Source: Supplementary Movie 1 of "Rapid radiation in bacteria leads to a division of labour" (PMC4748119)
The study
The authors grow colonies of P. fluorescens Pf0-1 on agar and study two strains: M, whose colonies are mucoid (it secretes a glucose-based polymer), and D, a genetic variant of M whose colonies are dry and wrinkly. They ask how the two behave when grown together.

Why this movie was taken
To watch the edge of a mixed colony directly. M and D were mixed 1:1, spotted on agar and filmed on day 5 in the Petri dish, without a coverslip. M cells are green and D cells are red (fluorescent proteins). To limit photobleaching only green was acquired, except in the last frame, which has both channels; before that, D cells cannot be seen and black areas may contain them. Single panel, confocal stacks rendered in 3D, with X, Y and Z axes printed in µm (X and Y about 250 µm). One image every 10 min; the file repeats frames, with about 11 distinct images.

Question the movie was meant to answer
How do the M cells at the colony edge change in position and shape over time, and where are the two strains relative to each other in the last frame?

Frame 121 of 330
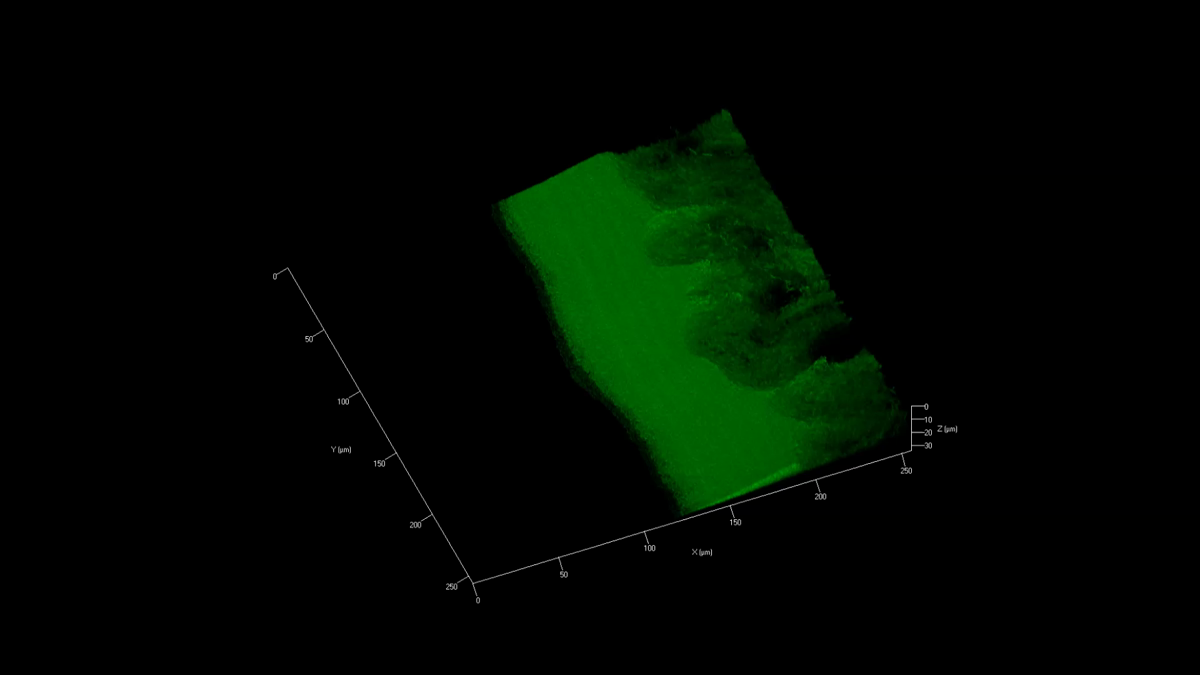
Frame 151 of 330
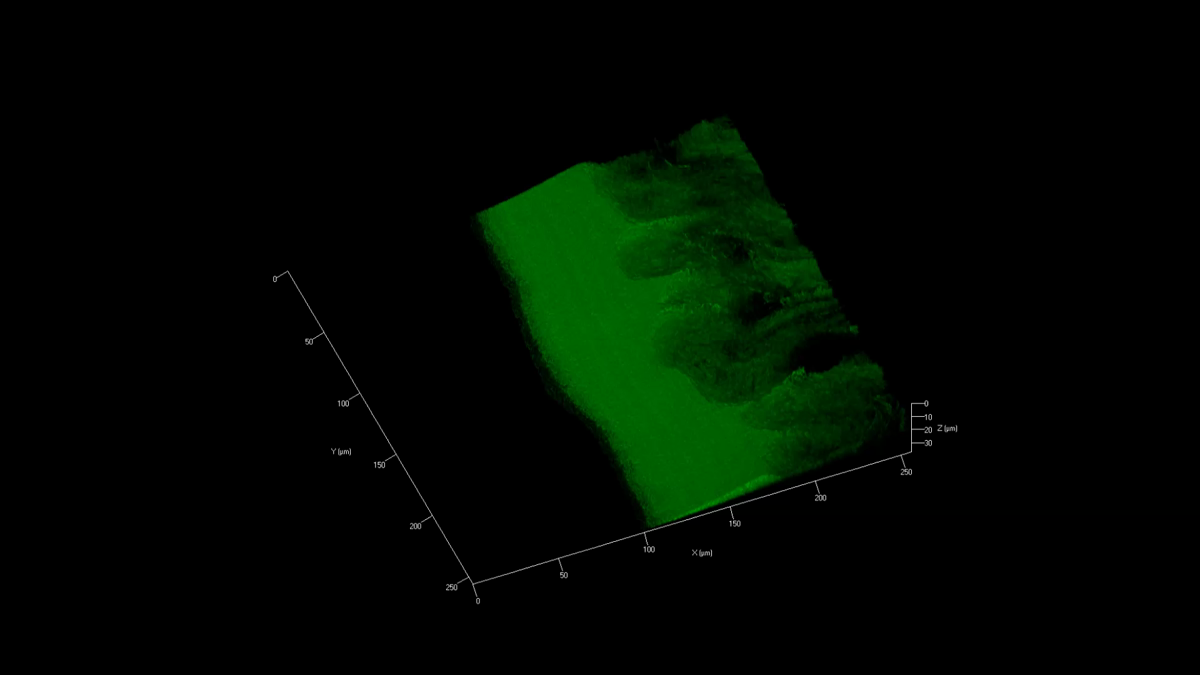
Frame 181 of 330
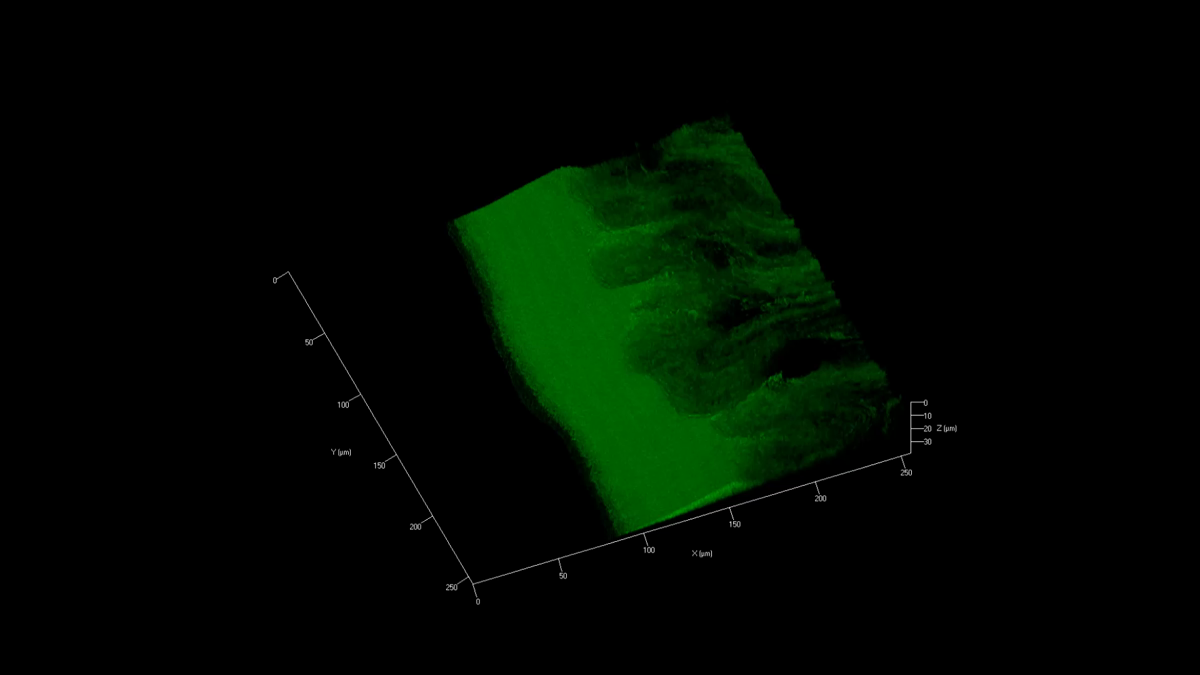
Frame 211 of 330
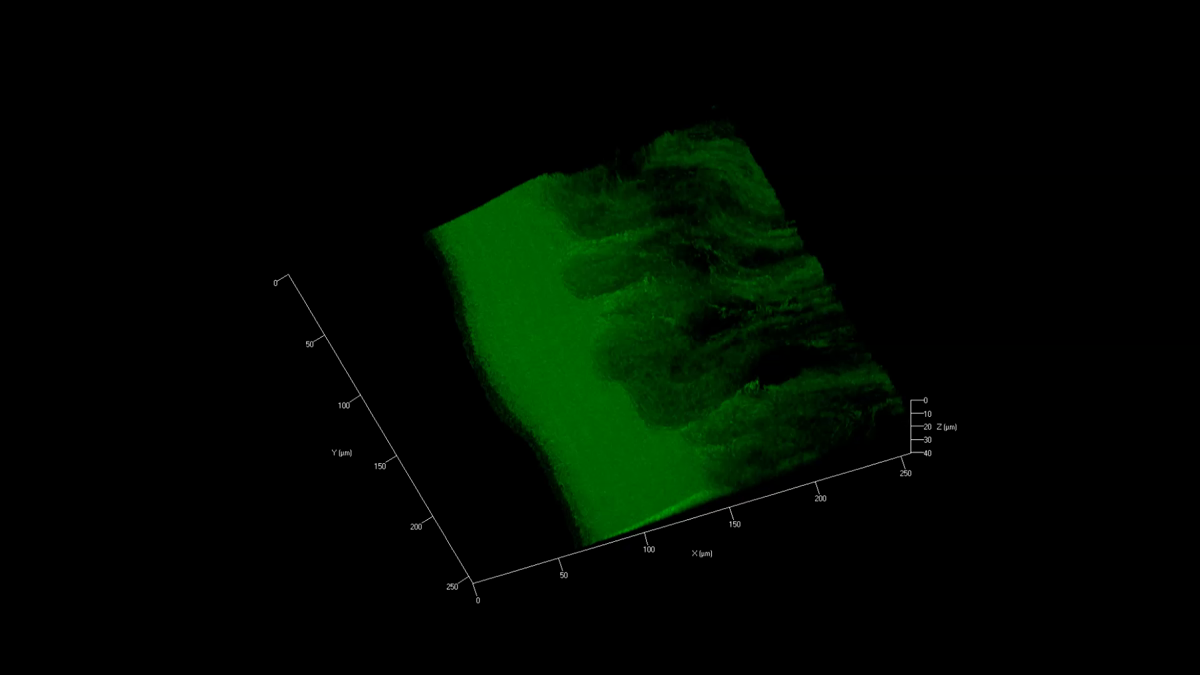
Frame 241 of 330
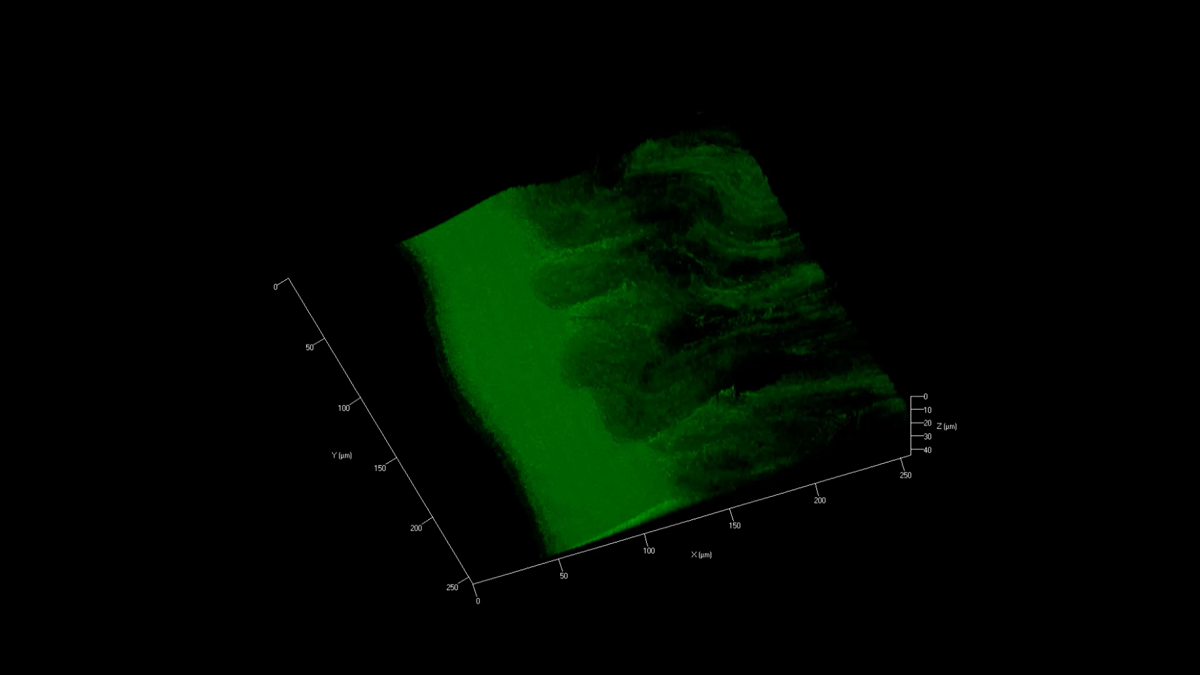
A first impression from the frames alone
Lobe tips outrun the M clusters between them, as in a growing fingering instability. By the notes' rough measurements, lobe tips move about 16-20 µm per 10 min while M clusters in the tongues move about 11-14 µm, and one tongue visibly lengthens. The lobes are therefore not just carried as fixed shapes: they extend relative to the M left between them. Rounded tips with narrow residual tongues are the form expected when one material is driven into another across an unstable interface. In classical viscous fingering the less resistant fluid invades, which would be surprising if D is the stiffer, drier material. Growth-driven fingering, wetting over an M underlayer, or slip at the border could resolve that. The tongue clusters also lie farther back, so part of the difference may be the general speed gradient rather than fingering.

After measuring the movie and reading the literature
Lobes pull ahead, but fingering is not shown
In one film of a two-strain bacterial colony, rounded lobes of the pushing strain pull ahead of the inner ends of two tongues of the other strain, but material also slows steadily with distance behind the edge and, compared at equal distance, lobes are not consistently faster, so a fingering instability is not shown.

The spreading colony is a layered sheet: a belt of mucoid M at the edge, and behind it dry D riding over a thin layer of M. The first reader saw D's rounded lobes pull ahead of the M between them and suggested fingering. The test that would settle it, D's own velocity at known depth, cannot be run: D is invisible until the last image. My indirect test of passive stretching also missed 3 of 5 cases. What follows is one movie, four lobes and three tongues.

The raw observation holds. After rectifying the view, lobe tips advance 16.6-18.4 µm per 10 min, near the front's 18.1, while the inner ends of tongues 1 and 2 advance 15.4 and 13.6. Those two lengthen; the third notch does not grow steadily.

Material slows steadily inward, from about 18 µm per step at 60 µm behind the front to 11.5 at 145, and tongue clusters lie further in. So I compared lobes with adjacent tongues at equal distance. Lobes were faster in 3 of 6 pairs (C-t2 by 2.0, A-t1 by 1.1, C-t3 by 0.6), equal in 2 (both of lobe B's) and slower in 1 (D-t3). An artificial 2 µm difference was recovered. Tips themselves exceed adjacent tongue texture in 4 of 5 pairs, by 0.6-1.7 µm, and fall short in one; this is smaller than the raw 3-5 µm.

If points simply rode a speed profile measured elsewhere in the field, tongue amplitude would be 50, 58, 35, 64 and 72 µm; observed values are 38, 56, 52, 66 and 39. One clearly exceeds, two fit, two fall well short. Growth beyond stretching is therefore inconsistent, and stretching alone is an incomplete account. Inner ends are also not fixed pieces of material.

The gradient repeats in Movie 2, and the authors describe stationary M tracks under moving D. That drag causes the gradient is inference; growth within the sheet could look alike.

Fingering stays possible. Speed still varies with the lobes (correlation about −0.5), and a published model finds instability when a growing, less mobile population pushes a more mobile one (PMC13687236), so D's presumed stiffness is no paradox. The stills at days 2 and 22 show modest lobes.

The paper shows the lobed border and left-behind M but I found no speeds or lobe growth in the passages, figures and supplement examined. Verdict: real lengthening of two tongues, probably mainly from a known kind of layered flow, with a lobe-specific excess in some pairs whose cause is untested.

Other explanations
1. Growth-driven fingering as a real contributor: about 0.25. Needed tests: D velocity with both channels at set depth, and change of polymer or agar water; neither can be run. For: lobes A and C faster at equal distance, t2/B above passive, correlation, rounded tips; a model predicts instability when the growing pusher is the less mobile phase (PMC13687236), so stiffness of D is not a paradox. Against: B shows none, D is reversed, 2 of 5 amplitudes are well below passive; days 2 and 22 show modest lobes (Fig. 3c,d stills). 
2. Depth shear: tip is a D boundary, tracked texture is M, partly beneath D. For: tips B and C run about 1 µm per step faster than texture just behind them; M lies under D. Against: tips are slower than tongue 3 texture by 0.7-1.3; green threads persist at the surface in frame 315, so tongues are not only underlayer. About 0.5 as a contributor, compatible with the others; depth not measured. 
3. Height parallax: 10 µm of height shifts apparent X by about 4 µm (my estimate from axis geometry); not corrected; unlikely to give 4 µm at every step. About 0.05 as main cause. 
4. Threshold drift of apices as M thins: apex 1 ended 14-18 µm ahead of its prediction and apex 3 jumps, so apices are not material points. It biases amplitude in an unknown net direction, and could explain some of the failed predictions.

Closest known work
PMC4748119 (source, opened by passages): same movie, D pushes and M is left beneath; no velocities found. 
PMC13687236 (nearest outside paper, opened by passages): two-population Darcy theory, fingering at an internal border when a less mobile growing population pushes a more mobile non-growing one. Same geometry; differs as a model aimed at tumours, with non-growing leading phase, not known for M. 
PMC6959979 (opened by passages): friction-based instability in mixed motile/non-motile colonies, at the outer front and driven by motility; here the border is internal and pushing is by growth according to the authors. 
PMC9578434 (opened by passages): mucoid polymer makes space in Pf0-1 colonies; no border kinetics in the passages read. 
PMC13048239 (abstract only): classical viscous fingering, less viscous fluid displacing a more viscous one. 
Left as new: only the measured speed gradient and mixed lobe/tongue comparison in 1 movie.

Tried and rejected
Pooled tracking on the median front was replaced by narrow bands with the local front, as the front is curved and its speed varies along Y. The first passive prediction (52, 64, 43, 67 vs 38, 56, 52, 66) used a profile partly built from the bands tested and omitted notch 3; replaced by a held-out version, which fits less well. Tongues-only and all-band profiles gave the same pattern. Last-frame boundary comparison was rejected because surface and render depth change. Movie 2 lobe kinetics rejected as too noisy; its tracking near the cut left edge and in the last step is unreliable. 'Tongues are purely underlayer' rejected.

